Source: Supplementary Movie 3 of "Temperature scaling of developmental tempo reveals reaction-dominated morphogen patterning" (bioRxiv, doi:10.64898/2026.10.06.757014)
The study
The authors raise embryos of the Japanese rice fish medaka (Oryzias latipes) at different temperatures and measure developmental speed, germ-layer patterning, and the clearance, diffusion and distribution of Nodal and Lefty signalling proteins. Some measurements are compared with published values for zebrafish.

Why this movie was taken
It is a side-by-side reference recording of the development of the two fish species. Left panel: a zebrafish embryo, with part of a neighbouring embryo at the lower right corner of that panel. Right panel: a medaka embryo. Imaging is brightfield time-lapse, so there is no fluorescent marker and grey levels only show how light passes through the sample. No treatment is mentioned; strain and temperature are not stated for this movie. The printed clock (hours:minutes:seconds) runs from 00:00:00 to 71:44:00; the frame interval is not stated, and many frames in the file are repeats. Scale bar 500 µm (printed in the left panel).

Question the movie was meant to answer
How does the course and timing of development compare between a zebrafish and a medaka embryo over about three days?

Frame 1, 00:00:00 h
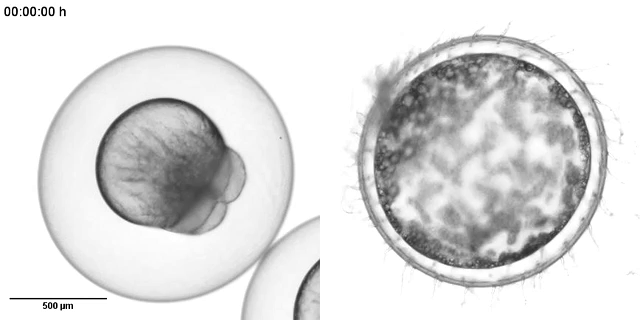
Both embryos are fertilised fish eggs in which a small cap of cells divides on top of a single large yolk. Teleost cleavage is meroblastic: cytoplasm gathers at the animal pole and is cut into blastomeres, while the yolk stays whole and feeds the embryo. These early cycles run on maternal products; in both species, zygotic transcription, Nodal/Lefty patterning of the germ layers and spreading of the blastoderm over the yolk follow later. The recording compares how fast each species moves through this shared programme.

The zebrafish is in early cleavage. A few large, rounded blastomeres bulge from the yolk, separated by clear furrows, probably the four-cell stage, although overlapping cells make the count uncertain. Streaks in the yolk converging on the cap probably mark channels that carry cytoplasm toward it. The wide perivitelline space shows that the chorion has lifted after activation.

The medaka egg fills much more of its chorion, which carries short villi and a tuft of attaching filaments. Droplets, probably oil, crowd its periphery, and a narrow perivitelline space suggests it too has been activated. No blastomeres can be resolved, so its stage is unclear. The filaments normally mark the vegetal pole, so the cell cap probably lies opposite the tuft.

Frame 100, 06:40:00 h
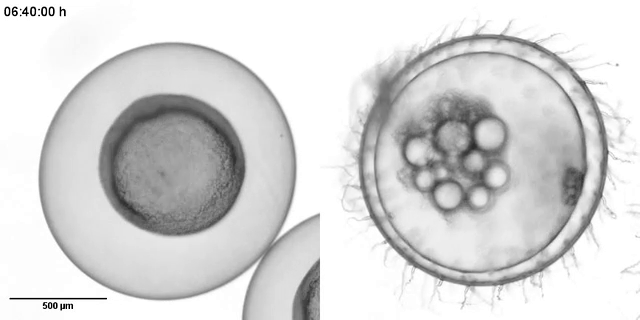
The zebrafish has moved from cleavage to epiboly, and probably into gastrulation. Its blastomeres subdivide without growing, giving a many-celled mound by about 2 h and a fine-grained blastoderm that flattens over the yolk by 3:20. This spreading depends on cells intercalating radially and on pull from the yolk syncytial layer, known from other work. By 3:44 the embryo has turned so that cells face us; from 5:28 a thicker rim, broadest on one side, is visible. This may be germ ring and shield, where Nodal-dependent mesendoderm internalises, but no involuting cells are resolved.

The medaka segregates its egg contents and then cleaves. Droplets clear from one side, gather near the filament tuft and fuse into about ten large globules, probably oil; in medaka, microtubules are known to guide this transport. The cap bulges opposite by 1:52 to 2:00, supporting the earlier placement, and membranes divide it into a row of cells between 2:16 and 2:56. The medaka therefore probably started uncleaved, some two to three hours behind the zebrafish's first cleavages. Later both poles shift, suggesting the egg rolls in its chorion.

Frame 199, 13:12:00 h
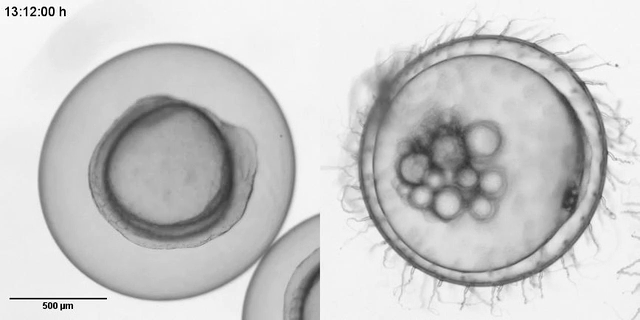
The zebrafish passes from gastrulation into axis formation, and probably early segmentation. The coarse cell texture over its yolk thins to patches by 7:44 and is gone by 8:16, consistent with the blastoderm finishing its spread, though yolk plug closure is not resolved. A thickening appears at the margin at 8:16, and by 9:52 opposite ends of the embryo bulge, probably head and tail bud. Convergence and extension, known from other work to narrow and lengthen the axis, likely build this body, which wraps around the yolk by 13:12. The embryo also turns; somites cannot yet be distinguished.

The medaka shows no body axis. Its shaded patch, probably the blastoderm, darkens and broadens until about 10 h, then fades between 11:00 and 13:00 while a thin crescent appears at the egg's edge. The globules move only about 65 µm in that time, a roll of roughly ten degrees, too little by itself to carry the whole patch out of view. The blastoderm has therefore probably also flattened into a thinner, more transparent sheet, whose edge we now see in profile. About ten globules persist, so fusion has slowed. The gap between species has widened, making slower medaka tempo more likely.

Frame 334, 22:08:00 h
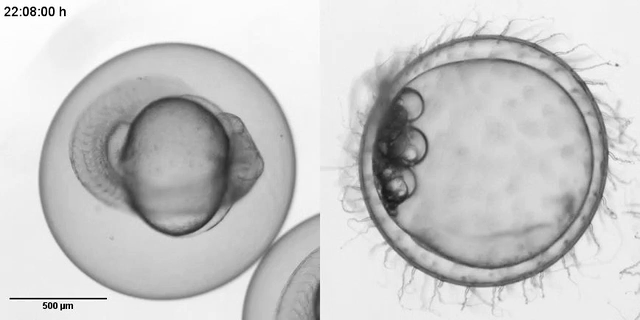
The zebrafish has moved through segmentation into organ formation. A rounded eye primordium is visible in the head by 14:40, and repeated blocks along the trunk, now recognisable as somites, become clear chevrons by 19:12. The tail bud lifts off the yolk from 16:16 and lengthens, while the yolk pinches into a ball and a narrow extension. In other work, tail progenitors supply this growth and a segmentation clock paces somite formation. Its pose is stable until about 20:30, then changes orientation twice by 22:08; early muscle coiling, which in other work begins near 17 h after fertilisation (PMC8492062), may contribute, but no contraction is resolved.

The medaka is probably finishing epiboly and beginning its body axis. Its thin crescent spans a longer arc by 14:40, as a spreading blastoderm would. The globules swing to the egg's edge by 16:16, so the egg rolled again; in profile they overlap, so further fusion cannot be judged. From 19:44 a faint line crosses the yolk, and it darkens by 21:04 to 22:08 with little change of place. An advancing blastoderm margin should sweep across the yolk, so the line is more likely the nascent embryonic axis, although a tissue fold is possible. The zebrafish reached this phase about ten hours earlier, strengthening the case for slower medaka tempo.

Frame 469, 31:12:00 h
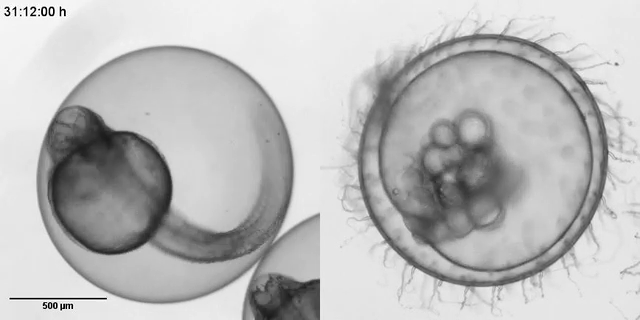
The zebrafish has probably passed from late segmentation into the pharyngula period, when the body plan is set and organs differentiate. Its trunk and tail lengthen into a long curve that follows the chorion wall, and by 25:12 a rounded eye lies beside a brain with clear spaces, probably ventricles. The embryo holds a different posture in nearly every view, with head and tail swinging around the chorion. That suggests muscle is now contracting: in other work, spinal motor circuits drive spontaneous coiling at this age, though no single twitch is resolved. The darker head may be thicker tissue or early pigment.

The medaka is building its embryonic axis. The faint line thickens into a continuous slender band by 24:00 to 24:32, running from beside the globules across most of the egg, and it keeps its place relative to them until the egg starts to roll. Between about 25:36 and 28:16 the egg rolls, bringing roughly ten globules to face us, so little fusion has occurred. The band turns with them and shortens as we see it more end-on, becoming a diffuse dark mass beneath and beside the globules. This shared movement supports a body axis attached to the yolk rather than a travelling margin. Neither somites nor eyes are resolved, so the medaka still trails.

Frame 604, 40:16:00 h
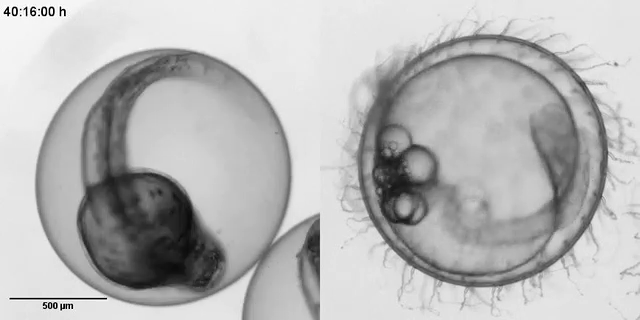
The zebrafish is deep in the pharyngula period, differentiating pigment cells on an established body plan. Small dark spots, probably young melanophores, dot its yolk by 32:40. The eyes have darkened by 37:12, when speckles cover head and trunk, and branched melanophores stand out on the yolk at 38:40. In other work, neural crest makes these body melanophores, whereas the retinal epithelium pigments the eye. Continued posture changes fit active muscle.

The medaka axis now has a recognisable head: a band with a broad end at 32:00 to 32:40 becomes a slender body with paired bulges at the head, probably optic vesicles, by 34:08. This supports axis formation as the source of the earlier band and dark mass. The body curves around the yolk, its tail near the globules. Two pale, thin-rimmed vesicles lie there from 34:48; one may be Kupffer's vesicle, whose cilia set left-right asymmetry in other work, but a pair of them makes droplets or other vesicles just as likely. About six large globules face us at 35:44, yet about nine outlines are visible at 37:28, so overlap explains the lower count and little further fusion is shown. Somites remain unresolved.

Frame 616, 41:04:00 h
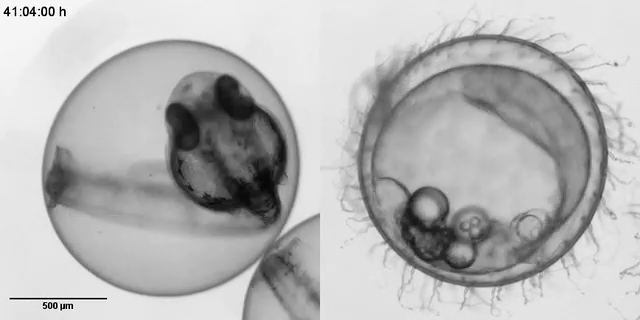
The zebrafish is actively moving a functional body, while the medaka axis is still carried passively by its egg. Head, yolk and tail of the zebrafish take a new arrangement at each view about 16 minutes apart, and its neighbour also shifts repeatedly. This favours muscle-driven movement over drift, although single contractions are still not resolved. Dark pigment fills both eyes, and melanophores lie densely along the yolk's flanks at 41:04. The new viewing angle prevents judging whether pigment increased.

The medaka egg turns progressively in one direction while the chorion's villi stay fixed, so the egg rotates inside its shell. Axis and globules swing together, bringing the head and trunk into profile. Rhythmic contractions of the yolk-covering layer, known in medaka, might contribute, but none is visible. The suspected Kupffer's vesicle travels with the tail region, yet smaller droplets appear at its rim, making an oil droplet more likely. No new medaka organ or somite is discernible.

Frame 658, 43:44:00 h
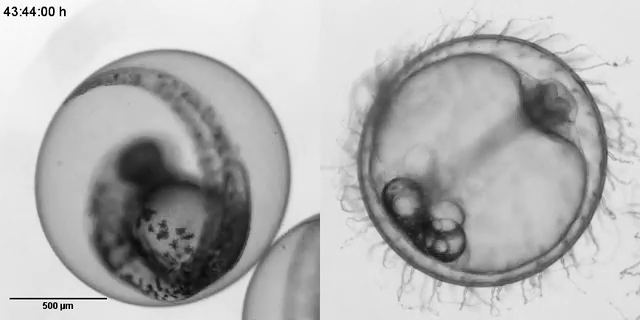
The medaka head is now a distinct mass set into the yolk, while the egg keeps rolling inside its fixed chorion. The head comes into profile by 41:28, and a notch indents the yolk beneath it from 41:52. The notch stays with the head as the egg turns and is deepest at 43:44, so it is probably a lasting groove made by the thickening brain and eye primordia rather than a passing contraction wave, although end-on viewing may exaggerate it. A slender trunk links the head to the globules near the tail. Between 41:52 and 42:56 the egg tumbles out of plane, so my earlier description of turning in one direction was too simple. Somites remain unresolved, and overlap prevents a reliable globule count.

The zebrafish continues changing posture, as expected from working muscle. Branched melanophores spread across its head, back and yolk, but no new organ appears. Its eye is heavily pigmented, whereas the medaka shows no pigment yet, which fits the medaka's slower tempo.

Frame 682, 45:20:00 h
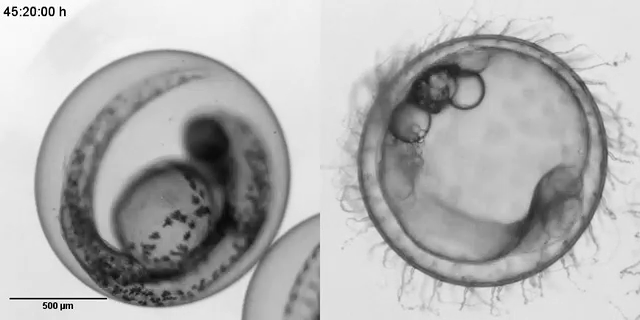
The zebrafish keeps driving its own posture changes with working muscle. It takes almost the same pose at 44:16 and 44:48 but a very different one at 44:32, and such a reversal suits flips between favoured postures better than slow drift. Its branched melanophores and pigmented eyes show no clear advance. The clear sac between head and yolk at 44:00 is probably the pericardium, but no heartbeat can be resolved.

The medaka egg keeps rolling inside its fixed chorion, carrying head, trunk and globules together. The yolk notch is lost when the head turns toward us, then reappears beneath it at 45:04 and 45:20, supporting a lasting groove made by the head. Rounded lobes there are probably developing eyes, still unpigmented. From 44:16 to 44:48 four large globules lie separate and face-on, against about nine outlines at 37:28, so a second round of fusion has probably taken place, though others could be hidden. Somites remain unresolved.

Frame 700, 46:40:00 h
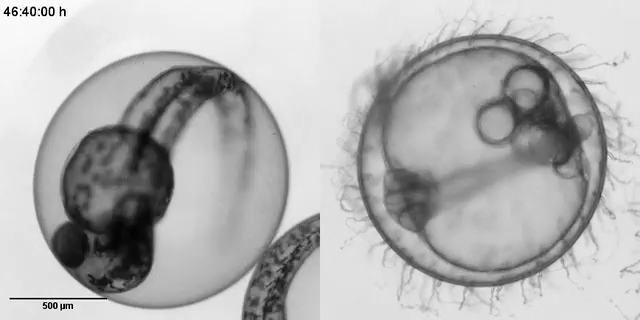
The medaka axis is still carried by its rolling egg. The turn is modest until 46:00; between then and 46:40 the head passes from one side of the yolk, across the egg, to the opposite side, while the globules cross the other way on the other face of the yolk. At 46:08 to 46:32 the yolk surface is pinched where the trunk or tail bends over the egg's edge, with a rounded lobe of body showing beyond it; by 46:40 there is also a pinch around the head on the opposite side. The groove therefore accompanies the body as a whole, not just the head, which suits tissue indenting the yolk better than a travelling contraction. The trunk now runs as a narrow, straight band from the broad head to the globules near the tail. Four globules are still separate at 46:32. Somites and pigment remain unresolved.

The zebrafish keeps repositioning itself, probably by muscle contraction, and its tail folds against the chorion because the body is now longer than the shell is wide. Its melanophores line the trunk in lengthwise rows, probably early larval stripes; in other work, migrating neural crest cells build these. The views at 45:52 and 46:00 also show a slender yolk extension under the trunk. These are probably features revealed by posture rather than new developmental steps.

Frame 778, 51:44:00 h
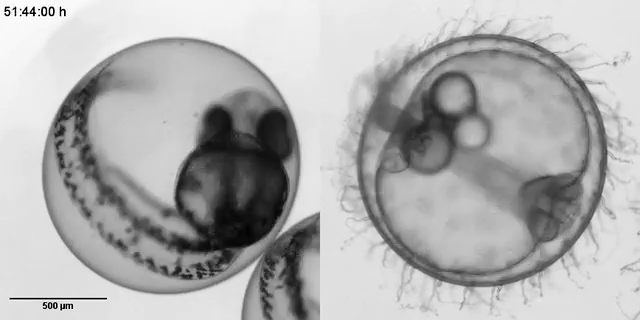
The zebrafish remains a muscle-capable, pigmented embryo confined in its chorion. It refolds at almost every view: the side-on poses at 47:28 and 48:16 match, but those between and after them differ, with the head on one side of the chorion at 48:48 and the other by 49:04. It therefore returns to favoured folds rather than resting in one. At 51:44 melanophores trace distinct rows along the trunk and tail, supporting early larval stripes. The clear sac between yolk and eye at 47:28 is probably the pericardium again. No hatching is visible.

The medaka is probably enlarging its brain and eye primordia on a body that still follows the yolk. In profile at 50:56, a thick head continues into a trunk that reaches toward the globules; at 51:44 the lobed head again sits in a yolk groove. The oil reserve has coalesced further, from four large globules at 47:04 to three main ones by 49:20 to 51:44. Continued rolling prevents measuring growth, and the eyes remain unpigmented. A pale vesicle near the tail at 50:56 has a thinner rim than the oil globules, which reopens Kupffer's vesicle as an explanation I had judged less likely. Somites remain unresolved.

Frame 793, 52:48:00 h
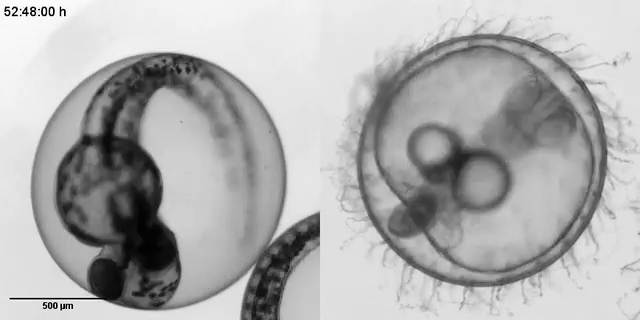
The medaka is probably coalescing its oil reserve further. At 51:44 two large globules and a smaller pale one lie together; by 52:00 only two are clear, and two stay separate from 52:08 to 52:48. The larger has grown by about as much as absorbing the pale one would add, so fusion fits better than hiding, although the merger itself was not caught.

The axis, in profile at 52:08, is a continuous body from bulky head to tail, with eye lobes on both sides of the head by 52:40. A dense rounded tip projects beyond the yolk at the tail end and turns with the embryo, so the tail bud is probably lifting free. The pale vesicle beside it remains unidentified. The eyes remain unpigmented.

The zebrafish keeps one folded posture at 52:08 and 52:16 while its neighbour shifts, then repositions by 52:32, supporting intermittent muscle-driven bouts. Melanophores are sparse on the yolk face seen at 52:00 but dense on the flank at 52:32, an uneven distribution revealed by turning rather than new pigmentation.

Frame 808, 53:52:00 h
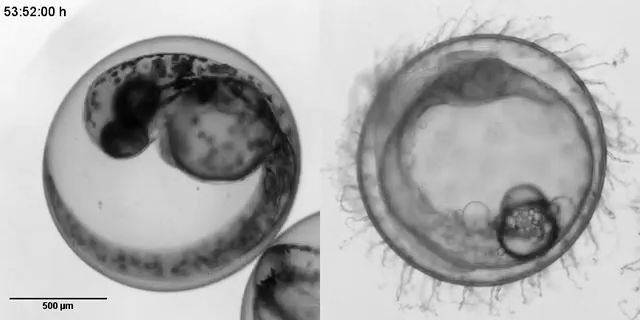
The medaka egg rocks rather than turning steadily: the oil and trunk swing about 60 µm out at 53:12 and are back by 53:20, then the egg shifts to a new position at 53:28, moves only slightly by 53:36 and turns strongly again by 53:44 to 53:52. Such there-and-back motion suits a reversible push or contraction better than simple drift, though neither is seen. The last turn lays the body in profile, a thick head continuing into a trunk that follows the yolk down to the oil, roughly half its circumference. The two large globules stay separate until 53:44, then line up one behind the other, so their overlap at 53:52 is not evidence of fusion. Tiny droplets cluster on or behind the nearer one, and thin-rimmed vesicles lie on both sides. Several such vesicles weaken Kupffer's vesicle as the explanation. The projecting tail tip is not clear after 52:56, leaving tail lifting unconfirmed: a tail bud bending over the egg's edge would look similar.

The zebrafish takes a new pose at every view, as expected from active muscle. A clear sac bulging along the front of the yolk from 53:28 is probably the pericardium, and a ringed structure behind the eye at 53:36 may be the ear vesicle. No new stage is evident.

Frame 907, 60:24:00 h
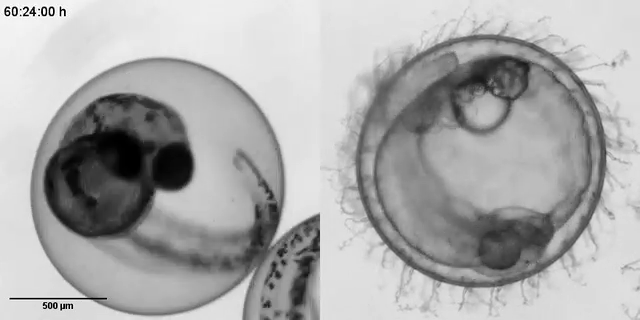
The medaka is probably extending its tail free of the yolk. A short, blunt projection clears the yolk surface beside the globules at 59:20, and by 60:24 a longer band with a squared tip lies in the perivitelline space, continuing from the trunk. This supports the tail lifting I had left unconfirmed, although rolling exposes different lengths and prevents a growth rate. In other work, tail progenitors and notochord expansion drive such elongation; the zebrafish tail lifted from 16:16. The medaka eye is now a well-rounded body at the side of the head. Its shading is slightly darker, but that could be tissue thickness, so pigmentation is not established. Two large oil globules stay distinct at 57:04, 58:08 and 60:24, so their fusion has paused.

The zebrafish keeps changing posture inside its chorion and has not hatched. The back-side view at 58:08 shows dense melanophores over head and yolk, and by 60:24 they line the tapering tail; turning prevents judging any increase.

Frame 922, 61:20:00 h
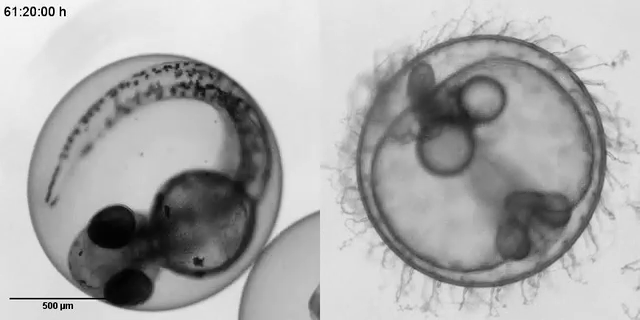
The medaka tail has probably separated from the yolk at its tip. After hardly moving from 60:24 to 60:32, the egg rolls by 60:48 and then shifts only slightly. During that slow phase, a rounded tail end comes into clear view in the perivitelline space at 61:12 and remains there at 61:20. This strengthens the case for a free tail. Because the oil globules move little, the tail may have shifted by itself, but a small roll or change of focus could also reveal it, so muscle activity is not established. The head now shows a lobe on each side, probably optic cups flanking the brain. They look no darker than the brain, so the shading at 60:24 was probably tissue thickness. The two large globules remain separate.

The zebrafish keeps repositioning inside its intact chorion. Its pericardium bulges between head and yolk at 60:32 and 60:56. A pale patch in one eye at 61:04 may be the lens. Melanophores are sparse on the yolk face seen at 61:20, again reflecting viewing angle.

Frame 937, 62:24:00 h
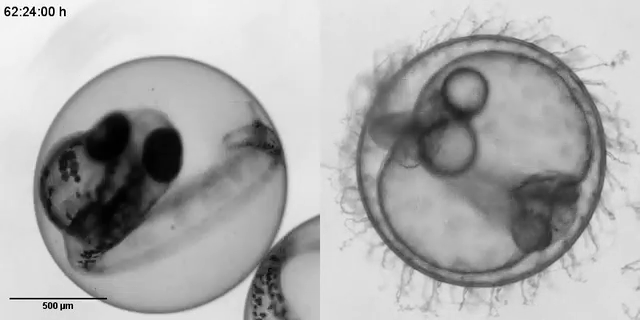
The medaka egg rocks, and its tail may now be moving on its own. By 61:36 the egg has turned to show the axis as a broad band around the yolk, it holds nearly still to 61:52, and by 62:08 it has returned almost to its 61:20 position, the head to within about 5 µm and the oil to within 30 µm. A return like this suits reversible contractions or tail pushes better than one-way drift, making my purely passive description less certain. Between 62:16 and 62:24 the tail swings from lying along the egg to pointing outward against the chorion, a sweep of roughly 180 µm. The head shifts about 95 µm and the oil about 45 µm in the same step, so a roll of the egg accounts for part of this, and early trunk muscle, which in other work begins to twitch around this phase, is possible rather than shown. The eye lobes remain unpigmented, and the two large globules stay separate.

The zebrafish changes posture at almost every view, still unhatched. The clear border along its tail at 61:44 is probably the fin fold, and the pericardium bulges between yolk and eye at 62:16. No new stage is evident.

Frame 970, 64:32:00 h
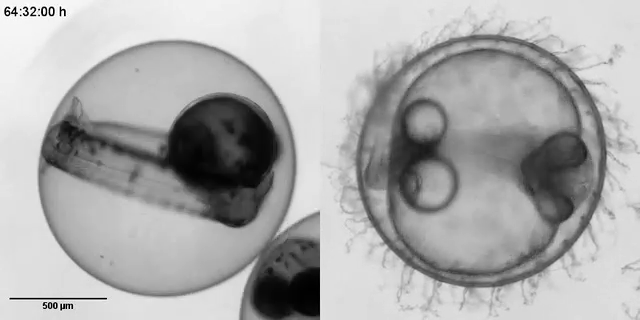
The medaka tail is now very probably moving by itself. It sinks from pointing outward at 62:24 to lie low beside the larger oil globule by 62:48, then between 62:56 and 63:12 swings back up to a slanted position higher along the yolk, a sweep of about 200 µm. During that upswing the head moves less than 10 µm per view and the oil only about 20 to 25 µm. It then holds much the same slant through 63:52. Such a reversible swing with an almost still head makes early trunk muscle much more likely than rolling, although no contraction is resolved. By 64:16 the tail is faint again, and by 64:32 the egg has rolled, bringing both head lobes into view, one on each side of the brain. These probable optic cups remain unpigmented, and the globules stay separate. From 62:48 one or two fine dark specks sit in the clear tissue beside the eye and keep their place there, possibly the first melanophores.

The zebrafish returns at 64:16 almost exactly to its 63:12 pose after several different ones, which supports switching between a few favoured folds set by chorion confinement. Fine lengthwise lines in its trunk at 64:32 may be muscle fibres. It remains unhatched, with no new stage evident.

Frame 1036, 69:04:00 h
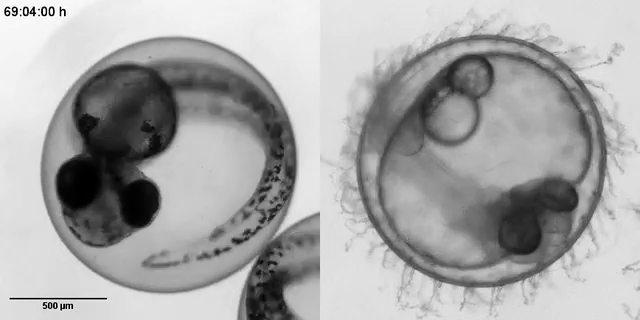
The medaka is building a larger head on an egg that is still rolling, strongly after 66:08. Views from 66:48 to 69:04 show two well-rounded eyes flanking the brain. At 69:04 the eyes look darker than the neighbouring brain, but the face-on eye at 68:16 is pale, so early retinal pigment is possible rather than established. Fine dark specks scatter beside the head at 67:28, and single specks keep their place next to the eye at 65:36, 66:24 and 68:16. Because they travel with the embryo as it turns, they are probably the first melanophores, though tiny droplets could look similar. A clear, thin-walled space borders the head at 66:08 and 69:04, probably the pericardial cavity. It may contribute to the yolk groove. The two large oil globules remain separate, so fusion is still paused.

The zebrafish is now strong enough to shift its whole egg: its chorion is displaced by about 175 to 195 µm at 66:56 to 67:12, at 67:44 and at 68:00 to 68:08, each time returning close to its starting place. Body thrusts probably do this, helped perhaps by the neighbouring egg it touches. Side views show the pericardium in front of the yolk and melanophores along the back. It remains unhatched, with no new stage evident.

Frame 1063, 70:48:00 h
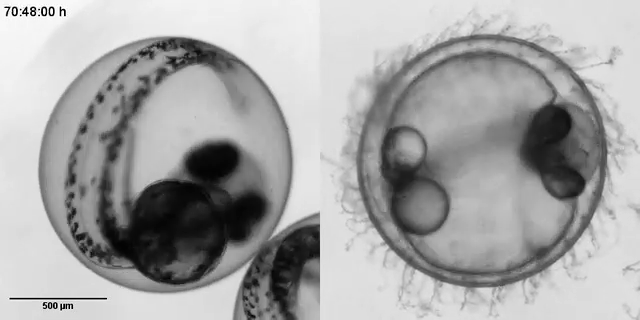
The medaka is rocking back and forth inside its fixed chorion rather than turning one way. The head swings up, back and out of plane by 69:52, holds nearly the same view through 70:08, then returns by 70:32 close to its 69:20 position. Reversible yolk-layer contractions or tail pushes could do this, though neither is seen. Both eyes look dark when the head faces us end-on, as at 70:48, but only mid-grey in profile at 69:52 and 70:08, so the darkening I noted at 69:04 is probably tissue depth rather than retinal pigment. A thin membrane bridges head and yolk in profile, supporting a pericardial cavity beneath the head. The two oil globules line up, then separate again, so they have not fused.

The zebrafish keeps refolding, still unhatched, and again displaces its chorion by nearly 200 µm at 69:28 and 69:44, with a return between them. At 70:32 an ear vesicle, probably containing otoliths, lies behind the eye, and a thin flap beside the yolk is probably a pectoral fin. Both organs may have been present earlier but hidden by posture.

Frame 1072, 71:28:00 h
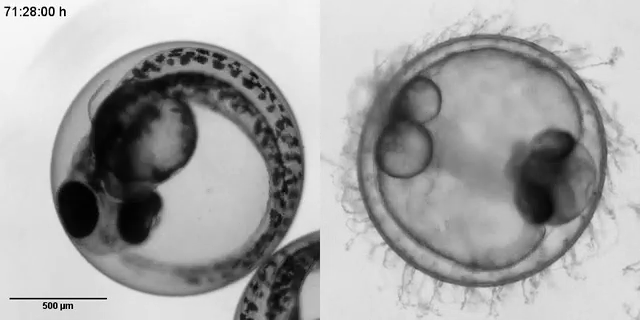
The zebrafish makes its largest push on the egg so far. Its chorion is displaced by almost 300 µm at 70:56 and 71:04, against about 200 µm in earlier bouts, while staying in contact with the neighbouring chorion, which moves much less; it returns near its starting place by 71:12. The whole egg seems to roll around its neighbour, so body thrusts explain this better than drift of the dish. The embryo holds one fold from 71:12 to 71:20 and refolds by 71:28, where a thin looped outline beside the yolk strengthens the case for a pectoral fin. It remains unhatched.

The medaka rocks again: the trunk swings one way across the yolk by 70:56, pauses to 71:04, then swings back past its starting position by 71:28, carrying head and oil globules along. The eyes vary from dark to pale with each turn, so retinal pigment is still not established, whereas zebrafish eyes had darkened by 37:12. That leaves a lag of at least 34 h in this recording, subject to unknown temperatures. The clear pericardial space remains in front of the head.

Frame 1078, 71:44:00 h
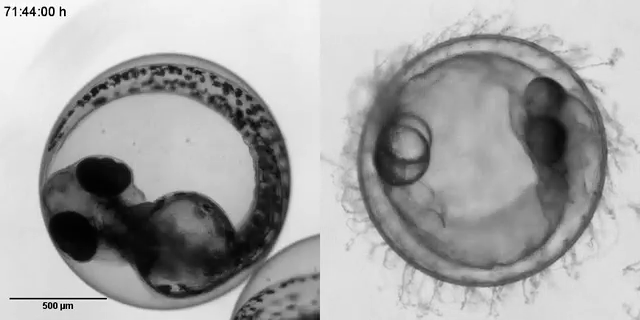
The medaka egg makes one more roll inside its fixed chorion, and the recording ends with its embryo still in early organ formation. By 71:36 the trunk, previously a blurred band across the yolk's middle, lies along its lower margin. At 71:44 it runs from the paired eyes around the yolk toward the oil, showing how much of the yolk the body now spans. The two globules slide into line, their outlines still both visible, so they have overlapped rather than fused. One eye is mid-grey, while the other is among the darkest parts of the head; because that one lies over thick head tissue, it still gives no firm evidence of retinal pigment.

The zebrafish refolds at each view, and its chorion shifts about 90 µm by 71:36, then stays put, again probably from body thrusts. A thin flap projects beside the yolk at 71:36 in this new posture, further supporting a pectoral fin. It ends unhatched but with pigmented eyes, patterned melanophores and probably working muscle, well ahead of the medaka in this recording, although unstated temperatures prevent attributing the whole gap to species.

